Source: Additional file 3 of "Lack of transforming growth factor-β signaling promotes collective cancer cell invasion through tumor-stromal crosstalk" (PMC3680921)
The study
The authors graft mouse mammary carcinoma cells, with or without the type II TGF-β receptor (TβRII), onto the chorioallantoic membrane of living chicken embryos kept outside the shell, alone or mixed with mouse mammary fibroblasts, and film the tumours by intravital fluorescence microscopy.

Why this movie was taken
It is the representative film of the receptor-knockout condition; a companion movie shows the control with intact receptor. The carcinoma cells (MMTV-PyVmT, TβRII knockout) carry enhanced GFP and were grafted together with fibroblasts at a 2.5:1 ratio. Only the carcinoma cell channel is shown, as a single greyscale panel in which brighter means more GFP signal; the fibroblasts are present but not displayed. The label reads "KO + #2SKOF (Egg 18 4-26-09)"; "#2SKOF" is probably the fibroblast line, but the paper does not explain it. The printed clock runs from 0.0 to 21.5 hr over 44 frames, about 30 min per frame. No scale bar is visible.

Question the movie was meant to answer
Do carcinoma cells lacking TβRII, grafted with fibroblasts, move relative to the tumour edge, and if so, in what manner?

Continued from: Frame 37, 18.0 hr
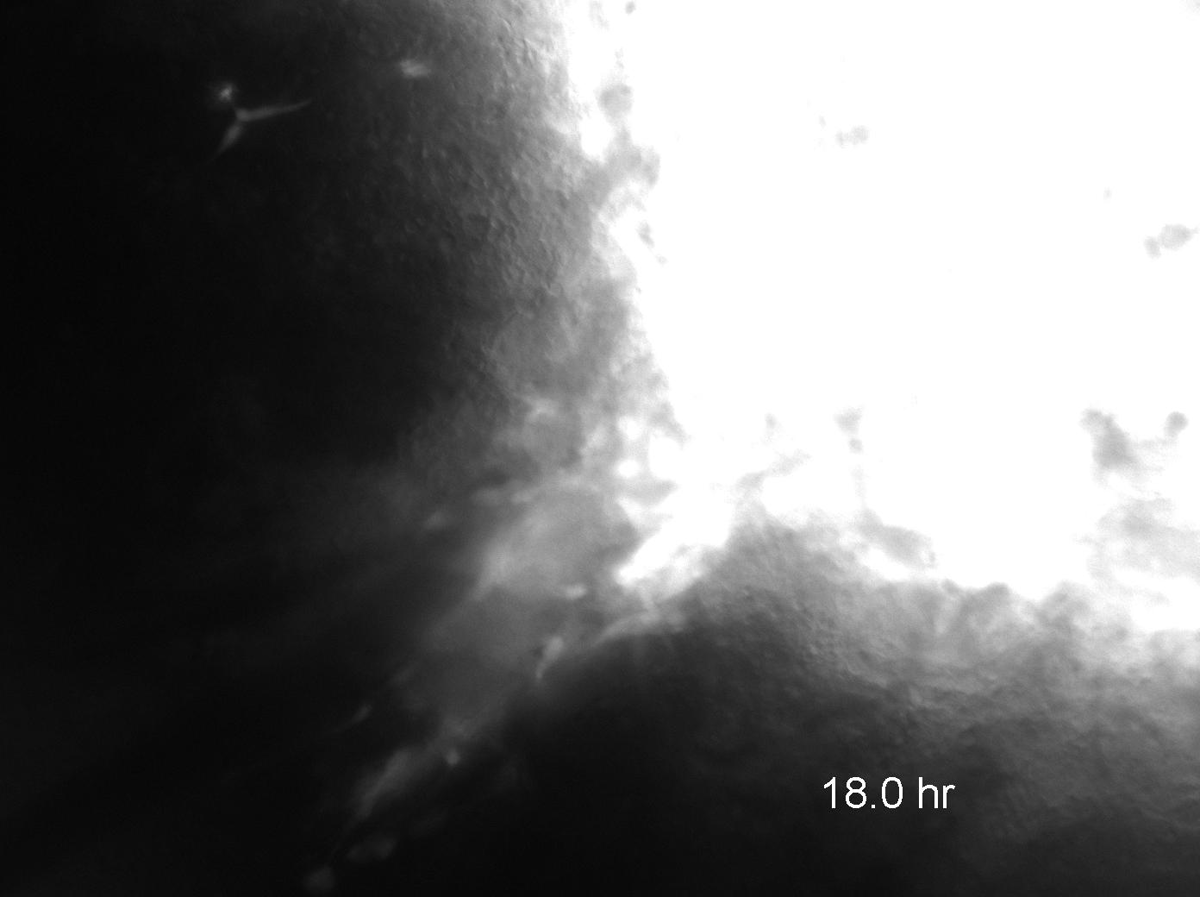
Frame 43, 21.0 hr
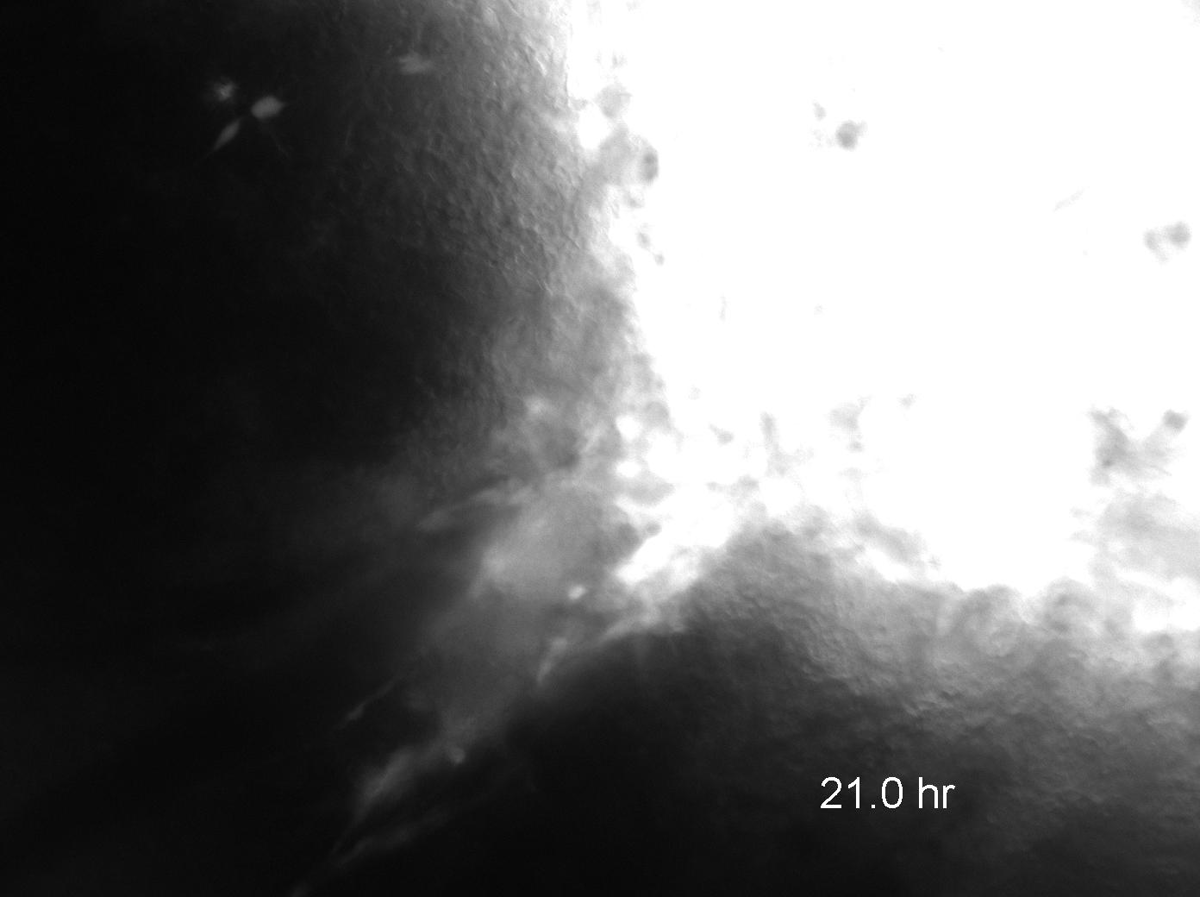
The middle cell of the detached strand prepares to divide. From about 19.0 hr it gathers into a thick spindle that tapers away from its neighbour, and by 21.0 hr it has withdrawn its tumour-facing arm and rounded into a bright, compact body, leaving a narrow dark gap to the lower daughter. Rounding of the whole cell, with a short remnant of its tumour-facing process, matches the mitotic entry that the strand's outermost cell showed early in the film, and it would also loosen contacts. The lower daughter stays a spindle tapering outward, and the innermost cell holds its place.

At the far end of the corner tract, the compact cells re-extend along their shared axis into a nearly continuous row, consistent with the two lobes spreading after division and with renewed crawling. The leading spindle's thin process now reaches this row, so the two files converge. On the opposite flank, the two daughters elongate and lie end to end on the same alignment. The ball behind the leading spindle still has not divided.

The main margin changes little, so movement remains confined to scattered cells and loose files.

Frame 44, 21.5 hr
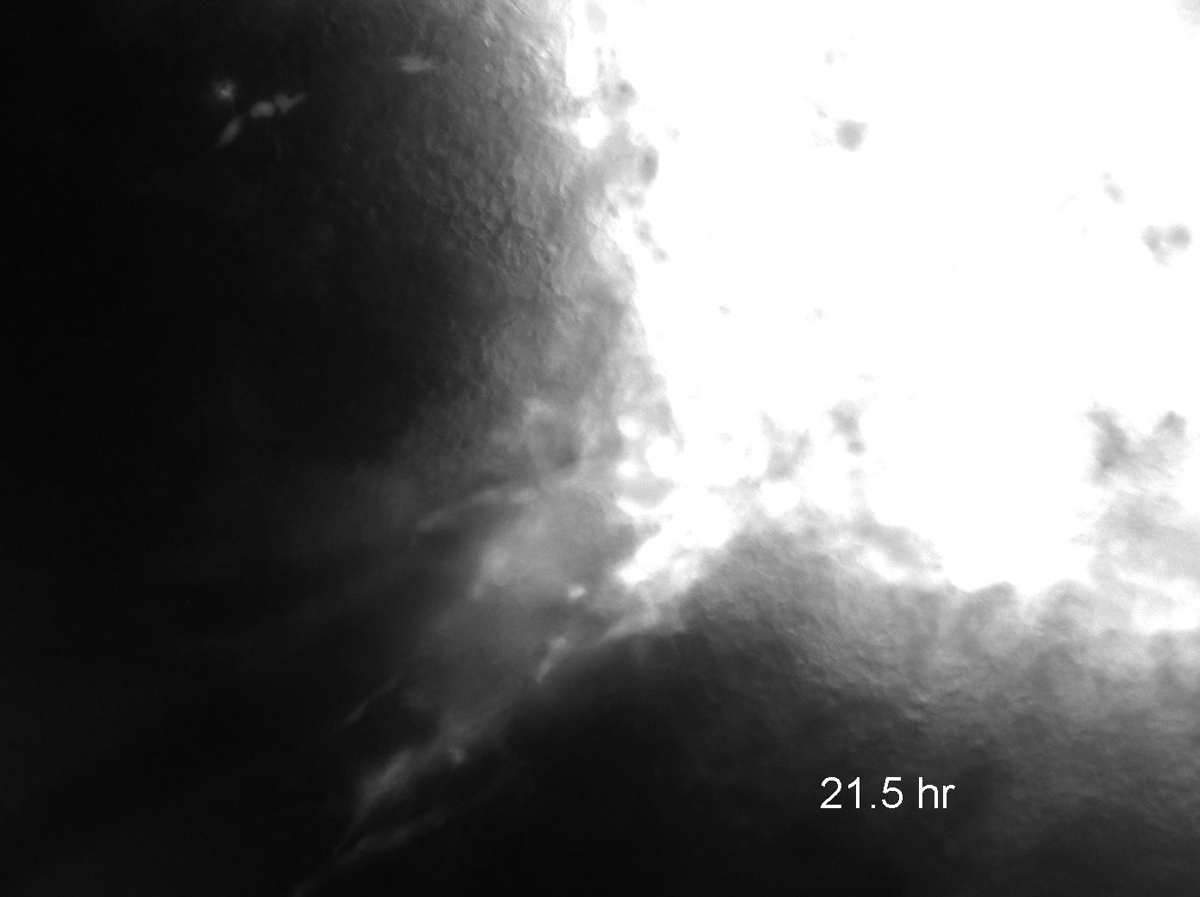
The rounded middle cell of the detached strand divides. Within half an hour its single compact body becomes two smaller bodies in line, separated by a cleft, and the one nearer the tumour carries a tapered process in that direction. The sequence of spindle, ball and pair repeats the strand's early division, so mitosis is much more likely than a beaded protrusion, although there is no nuclear label and the film ends before the daughters spread. Their spindle-shaped neighbour shortens slightly, and the innermost cell holds its place.

The corner tract changes little: the far row remains stretched along its shared axis, and the ball behind the leading spindle is still undivided. The margin does not move, and patches in the mass still vary with EGFP saturation.

Over 21.5 hr, these receptor-null cells combine limited stop-and-go movement in loose files and strands with repeated division outside the mass, while the tumour margin facing the strand creeps outward by only about one rounded-cell diameter. Intermittent contacts argue against a tightly joined file at the outlying ends. Fibroblast-made tracks could explain the shared alignment, but the fibroblasts are not shown, and this film alone cannot attribute the behaviour to TβRII loss.

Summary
TβRII-null carcinoma cells, driven by polyoma middle T, form an EGFP-rich tumour in the chick membrane, whose matrix and vessels, with the grafted fibroblasts, offer grip and paths. An aligned tract of carcinoma cells already extends from the mass at 0.0 hr and stays joined to it. Ahead of it, the farthest cell travels roughly two cell diameters outward by 4.0 hr and then stalls. A second cell follows on the same curved path by 8.0 hr, and the file then closes and reopens its gaps until it forms a nearly continuous row by 21.0 hr.

Cells outside the mass also divide. Spindle, ball and paired bodies follow one another in the detached strand's outermost cell (2.5-3.0 hr), the tract's tip cell (5.0-5.5 hr), a spindle on the opposite flank (16.5-17.0 hr) and the strand's middle cell (21.0-21.5 hr). A cell in the far file probably divides at 17.5-18.0 hr. The Y-shaped figure in the strand is the middle cell touching one of the first daughters.

Landmarks in the margin facing the strand shift outward by about one rounded-cell diameter, much of it in the first 3 hr and almost all by 9.5 hr, and the tract moves less. Growth or relaxation of the graft could cause this. The wider EGFP saturation at the end does not by itself show growth.

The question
Partly. Some knockout cells do move relative to the tumour edge, but slowly and in stops and starts. The best evidence is the far file at 0.0-4.0, 8.0, 12.5 and 21.0 hr: cells follow a common axis outward while the tract behind them stays connected to the mass. This looks more like a multicellular strand or stream than free dispersal of single cells, although the outlying cells visibly make and lose contact and blur hides junctions in the tract. Division adds cells to the files, so not all lengthening is migration. A mammary cancer line from a polyoma middle T mouse moves collectively without added TGF-β and switches to single-cell movement with it [PMC3492491], which fits but does not prove a role here. The companion control film, only 7.25 hr long, also shows aligned strands and separate spindles, the tract formed before filming, and fibroblasts are not shown, so this film cannot assign the behaviour to TβRII loss.

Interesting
First, four outlying cells appear to divide within 21.5 hr, mostly along the line of their file. I am fairly confident of these events, not of their cause. TGF-β restrains the cell cycle of mammary epithelium [PMC1779461], so receptor loss could permit this, but the oncogene alone might suffice. A histone reporter in both genotypes would give division rates and show how much strand length comes from division.

Second, one daughter of the strand's first division becomes a ragged, then condensed body with fine processes from about 11 hr and stays in place to the end; a round body behind the tract's leading spindle also persists for twelve hours. Normal mitosis is unlikely for either. The first is probably dying; the second could be dying, arrested or weakly attached. A caspase sensor would separate these options.

Third, spindles on both flanks of the tract share its axis, and successive cells use one curved path. A pre-existing structure, such as collagen, a vessel or a fibroblast track, probably guides them; confidence is moderate. Fibroblasts can leave matrix tracks for collectively moving carcinoma cells [PMC4309578]. Second-harmonic imaging of collagen, vessel labelling and the fibroblast channel would show which applies here, and grafts without fibroblasts would test whether they are needed.

